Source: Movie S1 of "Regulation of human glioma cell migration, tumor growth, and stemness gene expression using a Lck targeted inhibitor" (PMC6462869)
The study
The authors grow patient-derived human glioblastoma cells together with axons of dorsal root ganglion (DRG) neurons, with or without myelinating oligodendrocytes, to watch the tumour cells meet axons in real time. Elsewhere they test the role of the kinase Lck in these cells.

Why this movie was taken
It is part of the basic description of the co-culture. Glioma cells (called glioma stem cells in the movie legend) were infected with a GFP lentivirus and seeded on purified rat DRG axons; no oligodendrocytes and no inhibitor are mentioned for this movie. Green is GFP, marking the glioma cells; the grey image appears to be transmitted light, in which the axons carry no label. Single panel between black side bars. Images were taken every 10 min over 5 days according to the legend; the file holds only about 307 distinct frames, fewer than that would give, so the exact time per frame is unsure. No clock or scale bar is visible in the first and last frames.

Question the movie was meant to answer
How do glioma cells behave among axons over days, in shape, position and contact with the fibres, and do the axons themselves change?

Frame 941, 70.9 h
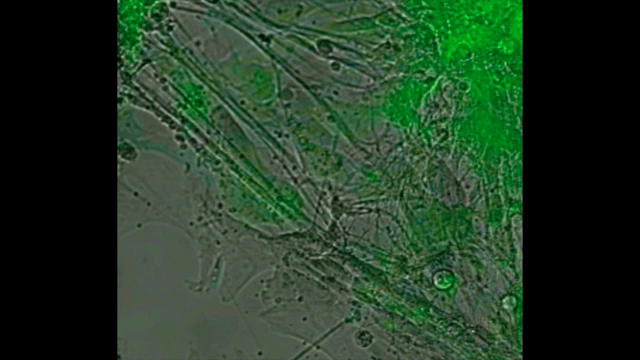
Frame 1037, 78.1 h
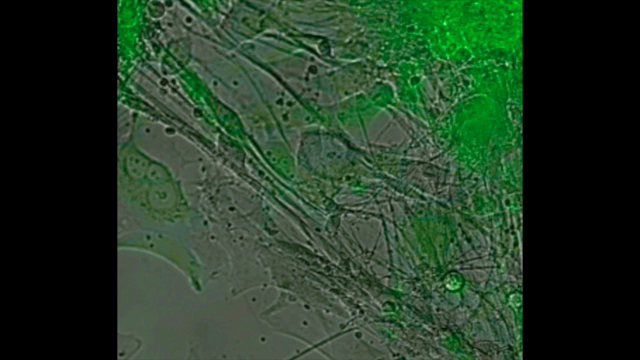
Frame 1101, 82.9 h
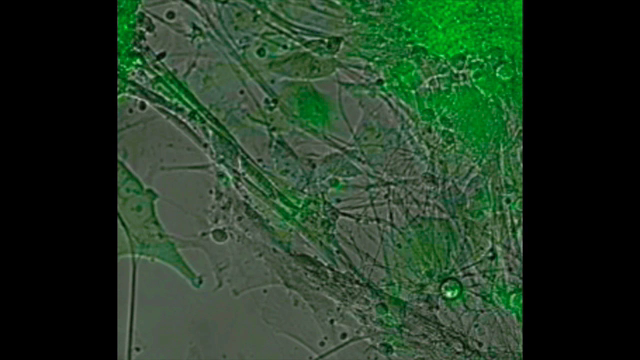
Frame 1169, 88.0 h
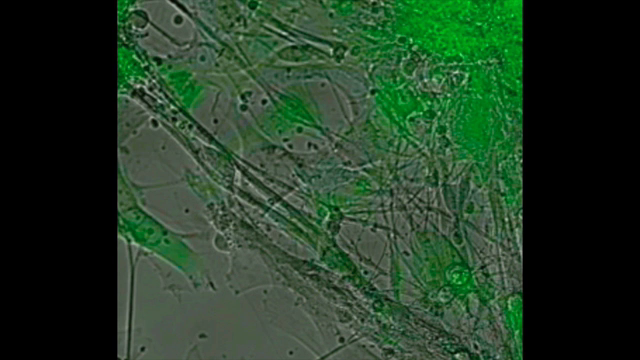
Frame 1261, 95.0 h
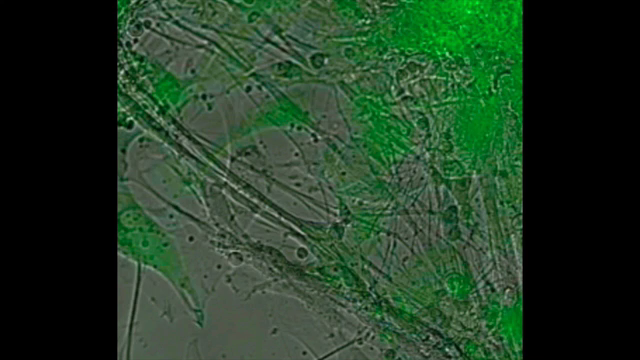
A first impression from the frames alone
A glioma cell stays round and undivided for about 32 h, then loses GFP and leaves a smaller ring. Frames: the patch rounds between 66.3 and 67.2 h, stays one sphere, keeps GFP at 99.2 h, and is a smaller GFP-free ring by 101 h. Established: normal mitotic rounding usually lasts far less than this. Loss of cytosolic GFP over roughly 2 h or less after such a long hold fits membrane permeabilisation. Inference: mitotic arrest, or a stressed detached state, ended in delayed death. Phototoxicity or lentiviral load may contribute. It may also be a long-lived rounded state on axons, which would matter for counts of mitotic or dying glioma cells.

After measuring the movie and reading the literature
Rounded glioma cell persists, then loses its fluorescence
In one movie, one green tumour cell rounded up on nerve fibres and stayed round with no division seen for at least 8 to 19 hours, was then joined by a second green cell, and later a green sphere at the same place faded to a colourless ring that may be a dead cell.

What is missing comes first. This movie has no death dye, no nuclear marker and no depth, so neither death nor mitotic arrest can be tested in it. The one usable check, whether green signal in the surrounding region drops when the sphere fades, showed no drop between frames 1318 and 1336; it is too noisy to exclude leakage. Everything below rests on 1 of 1 sphere followed to its end, in one movie.

What is seen: a GFP-positive glioma cell on the fibre bed condenses and is a bright refractile sphere between two consecutive images, frames 880 and 886. Until frame 1144 it is one ring of 10-11 px radius, with nearly steady GFP and no cleavage in the frames viewed. This clear hold lasts about 19 h if the file spans 120 h, or about 8 h if each distinct image is a 10 min step. Both are longer than ordinary mitotic rounding (established knowledge).

The first reader missed the next step. At frames 1144-1156 a second green body comes from above and joins; integrated GFP rises about 1.6-fold while the regional total stays level. Until about frame 1290 the sphere is covered or possibly wrapped. A sphere of nearly the same size and GFP is visible again at 1297-1318, but its identity with the first is inferred. The reported 32 h (about 14 h on the other clock) is therefore not shown to be one uninterrupted, undivided cell.

At the end, green on the sphere fades over about 3-5 distinct images after frame 1318, and a slightly smaller ring without GFP remains. Whole-field green is stable, so bleaching is unlikely. No body is seen leaving, which favours membrane failure. Against this, a neighbouring green sheet withdraws across the site at the same time, and other empty rings lie close by. I put death by membrane failure at about 50%; mitotic arrest as the cause of rounding at about 20%.

The source paper uses the movie for pseudopodia and axon pulling and, in the passages and co-culture figures I opened, does not describe this. The other movies hold no cells. The nearest paper opened describes prolonged round-up in drug-treated glioblastoma cells; release of cell contents at death and tumour-cell engulfment are also known. What is left is one unrepeated event in a new setting, useful mainly as a caution against reading every round GFP cell in a still image as mitotic.

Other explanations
For the GFP loss (exclusive):
1. The late green belonged to, or left with, a neighbouring glioma cell that overlapped or wrapped the sphere; the sphere itself may have lost GFP while covered. For: jump at 1156, sheet retreat, regional sum conserved. Against: compact blob at 1297-1324 fades on the ring. About 30%. Cell-in-cell is a subset: a crescent or outer contour at 1168-1192, but inside and above cannot be separated in one plane. About 8%.
2. The ring after about 1342 is a different object: GFP-free rings lie beside the sphere from about 1132. About 12%.
3. Bleaching, focus or display artefact: whole-field GFP stable, ring still visible; a far box fell 7%, too little. About 3%. Others about 5%.
For the rounding (separate question): mitotic arrest about 20%. For: abrupt smooth rounding and long hold. Against or missing: no chromatin, plate or cleavage seen, no reference division. Division hidden in the covered period is not excluded, although the second body was seen approaching separately at 1144-1150.

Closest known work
NEAREST: PMC8306299 (opened): time-lapse of U251 glioblastoma cells, 60-90 mitoses per condition, with 'dramatically extended' mitotic arrest after round-up under an M2 agonist. Same: long-lasting round glioma cells. Differs: drug treated, mitosis scored, no axons; all control mitoses were normal.
PMC6294780 (opened): macrophage pyroptosis, membrane rupture with release of cytosolic proteins. Same kind of end point as proposed; other cell type, death dyes used.
PMC5624876 (opened): entosis stages of about 1, 7, 3, 3 and >24 h; inner cell degraded in 9 of 13. Internalisation shown there, not here.
PMC9632905 (opened): senescent tumour cells overtop and engulf neighbours over hours. Resembles the frame 1156 event only in outline.
Abstract only: PMC5505699, mitosis can drive entosis; PMC8657225, drug-induced mitotic defects and death in patient-derived glioma lines.
LEFT AS NEW: only the setting, one untreated glioma cell on DRG axons. No report of this exact event was met in the searches made, which were limited.

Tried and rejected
Ring-tracker radii at frames 1156-1290 and after 1333 were not used (green overlap, neighbouring rings). Fixed-box ROI means are confounded by passing cells. A strict ring detector missed even the visible sphere, so its null was discarded; a looser one recovered it at 889-1153. Regional GFP sum as a leak-versus-transfer test: no fall at 1318-1336, too noisy to decide. The first version of that loop printed nothing (frame-index error) and was redone. An earlier statement of mine that neighbouring boxes hardly change at rounding was too strong: the 'above' box falls 77 -> 66.

